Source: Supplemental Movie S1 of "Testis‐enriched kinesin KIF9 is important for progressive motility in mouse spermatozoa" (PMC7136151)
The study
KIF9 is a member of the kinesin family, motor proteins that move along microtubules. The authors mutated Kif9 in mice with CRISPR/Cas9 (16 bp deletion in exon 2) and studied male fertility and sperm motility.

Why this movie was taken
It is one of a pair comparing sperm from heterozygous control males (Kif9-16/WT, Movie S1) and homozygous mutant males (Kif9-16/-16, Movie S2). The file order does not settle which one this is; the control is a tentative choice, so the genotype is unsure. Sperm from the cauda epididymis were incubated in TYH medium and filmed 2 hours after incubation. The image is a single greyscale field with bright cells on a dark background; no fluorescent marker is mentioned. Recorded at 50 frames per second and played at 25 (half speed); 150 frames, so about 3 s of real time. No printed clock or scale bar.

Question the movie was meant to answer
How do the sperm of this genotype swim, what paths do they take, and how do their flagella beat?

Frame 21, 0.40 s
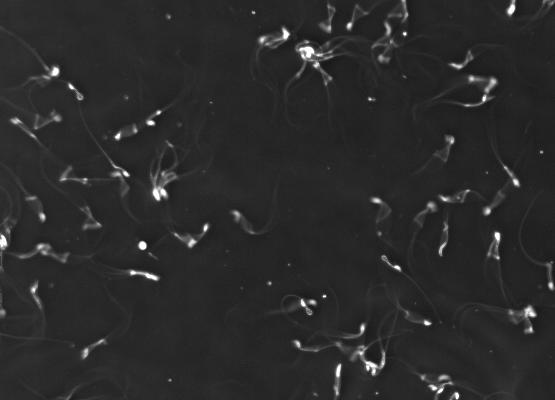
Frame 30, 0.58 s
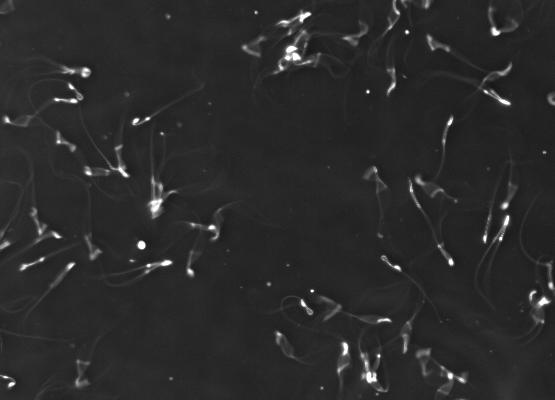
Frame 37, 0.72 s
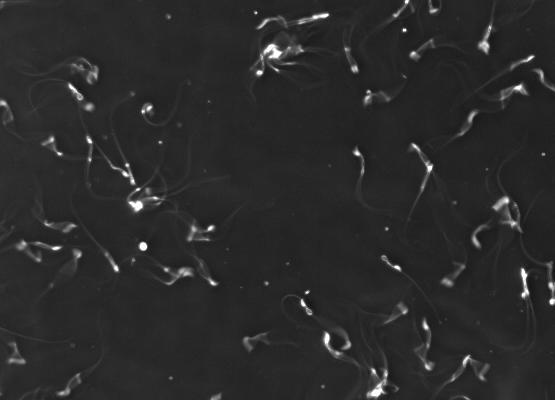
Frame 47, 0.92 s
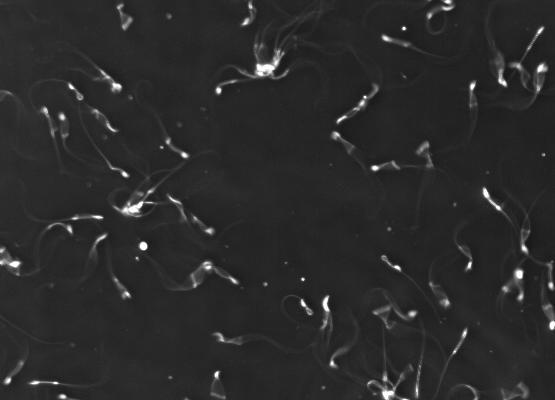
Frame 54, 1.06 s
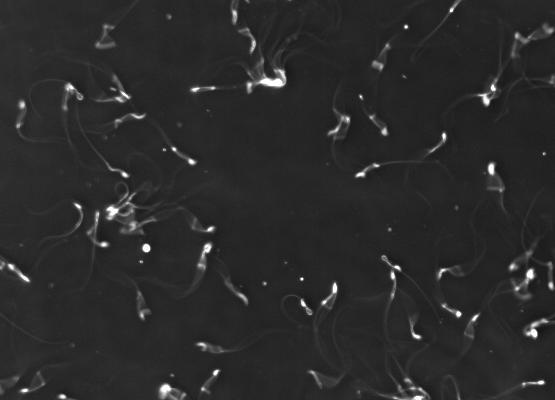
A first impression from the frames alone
Sperm turns by a loop-the-loop: a deep bend becomes a ring in the tail that stays nearly fixed in space while the head leaves through it. Frames: at 0.58 s the cell is nearly straight and heads away from its upper tail. At 0.68-0.72 s its front curls right round. At 0.76 s the head points the other way out of the hook. At 0.84 s a faint closed ring lies in the tail behind the head, and at 0.92 s a weaker arc remains there while the head has left on a new straight course. The ring stays near the original fold while the head moves away. Inference: the bend was not simply released, as Note 6 suggested. It probably travelled tailward at about the rate the cell advanced, so the cell threaded through its own curve and turned the long way, well over 180 degrees, instead of by the smaller direct angle. Known: flagellar bends normally travel tailward, and hyperactivated sperm make deep asymmetric bends. A closed loop carried down the tail as a turning manoeuvre is something the notes do not explain.

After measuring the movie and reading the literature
Mouse sperm turns by looping across its tail
In one short movie, two mouse sperm each formed a closed loop in the tail that crossed itself; in the better-seen one the head curled right round and left on a new course, although whether the loop was one bend sliding down the tail or a coil tilting in depth is not settled.

The missing tests come first: no high-speed or depth imaging exists here, cells at risk were not counted, and the end of the loop cannot be followed. What remains is 2 looping cells in one movie, of which 1 was traced.

In the flagged cell the front curls clockwise on screen from frame 30, the head crosses its own tail at 37-38, and the tail forms a closed ring at 39-43 with its free end leaving the crossing. Circle fits give radii of 6.5-8 px with most or all of the rim lit. Frames are not duplicated, and the ring is continuous with this cell. The heading changes from about 207 to -45 degrees, about 252 degrees the long way.

The reader's further claims hold only in part. The ring is comparatively still from 39 to 43, moving 9 px against 22 px for the head, but by frame 45 both have moved about 22 px. The arc at 0.92 s curls the opposite way and need not be the same ring. Turning along the tail moves rearward overall, centroid 24 px at frame 33 and 75 px at 43, but not steadily: it falls at 36-37 and again at 41, and the final jump partly reflects how the head hook was separated. The ring alone is about one full turn, 296-404 degrees by different measures. Tailward travel of one deep bend is the best explanation, at about 60%.

A second cell at the top edge also forms a ring behind its midpiece, crossing its tail; the ring drifts down-tail, becomes a kink and a hairpin, and the tail straightens. Its head is partly outside the frame, and it was judged by eye. Its ring narrows and reopens at 50-51, which favours a tilting three-dimensional coil. That rival stays live. Crossing is seen; threading through, control and purpose are untested.

None was found in the other movie, whose cells hold open C shapes. The detector barely caught the second loop and 3 of 8 tracks there were not inspected, so this says nothing firm about genotype or KIF9.

The paper does not report the event. Figure 4 shows tracks and single beat cycles without a closed loop, and text and legends are silent. The nearest opened work explains abrupt path changes in mouse sperm by rolling (PMC4354980). What is left as new is the self-crossing tail loop in 2 cells. My search covered titles and abstracts of open papers, so older hyperactivation work may already describe it.

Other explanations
1. Three-dimensional coil tilting as the cell rolls: live, about 40% as a contribution or the main process; overlaps with bend travel. For: opposite hook sense at 47; cell 2's ring narrows at 50 and reopens at 51; mouse sperm have large Z excursions (PMC6023239). Against: ring stays round in 41-43. Untestable in one focal plane.
2. Passive tightening and pop-out of the loop, ending only: about 30%. For: R 8 to 3 px over 43-45. Against: an 8.5 px arc at 47. Not resolvable at 50 fps.
3. Bend released in place: about 7%. Against: straight tail appears ahead of the ring and distances grow. For: the centroid is flat or falling over 35-37 and 39-42.
4. Another cell's tail or out-of-focus object: about 2%; continuous with this cell in 39-42. Weaker for the faint structures at 44-47.
5. Contact with the nearby particle or chamber surface: about 8%; head comes close to the particle at 39-43; particle movement was judged by eye only.
6. Exposure blur joining two bends: about 5%; ring is sharp in several frames.

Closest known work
Nearest opened: PMC4354980 (passages). Free mouse sperm change trajectory abruptly by episodic rolling. Same: spontaneous abrupt path change in mouse sperm. Differs: head-side switching; no closed tail loop in the passages read. Left as new: the self-crossing tail loop itself, in 2 cells.
PMC6023239 (opened, passages; abstract): travelling Z excursions; supports the 3D rival.
PMC9502204 (opened, passages): clockwise path chirality in mouse sperm; any link to these loops is untested.
PMC4557273 (opened, passages): sea urchin sperm turn sharply; a pulse of mean curvature accounts for it in simulation. No self-crossing loop in passages.
PMC13187331 (opened, passages): hyperactivated bull sperm reorient suddenly, described from tracks.
PMC5362262 (opened, passages): CatSper, flagellar bending and rheotactic turning by rolling.
Not opened (search result only): PMC10061002, PMC5680276, PMC10063217.

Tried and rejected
Ring detector: first versions failed or gave unusable duplicate peaks. The working version found the target (score 49, threshold 20) but the second loop only just (21-22), so its sensitivity is marginal. It gave 24 tracks in main and 8 in the other movie. I inspected 7 in main and 5 in the other: one isolated loop (the top-edge cell), one static particle, the rest clumps. The target was inspected separately and three further main tracks lie on the static bead. The remaining 13 in main and 3 in the other were not inspected. Loops that are short, edge-on or within clumps would be missed. Absence in the other movie is therefore weak and no genotype claim is kept. A hooked cell near (260,290), frames 100-119, did not close a ring. The automatic trace beyond the bend at frame 45 is unreliable. My earlier statements that the ring bend exceeded 360 degrees, that mutants were a contrast, and that the centroid rose by about 50 px as a clean trend are withdrawn or narrowed.

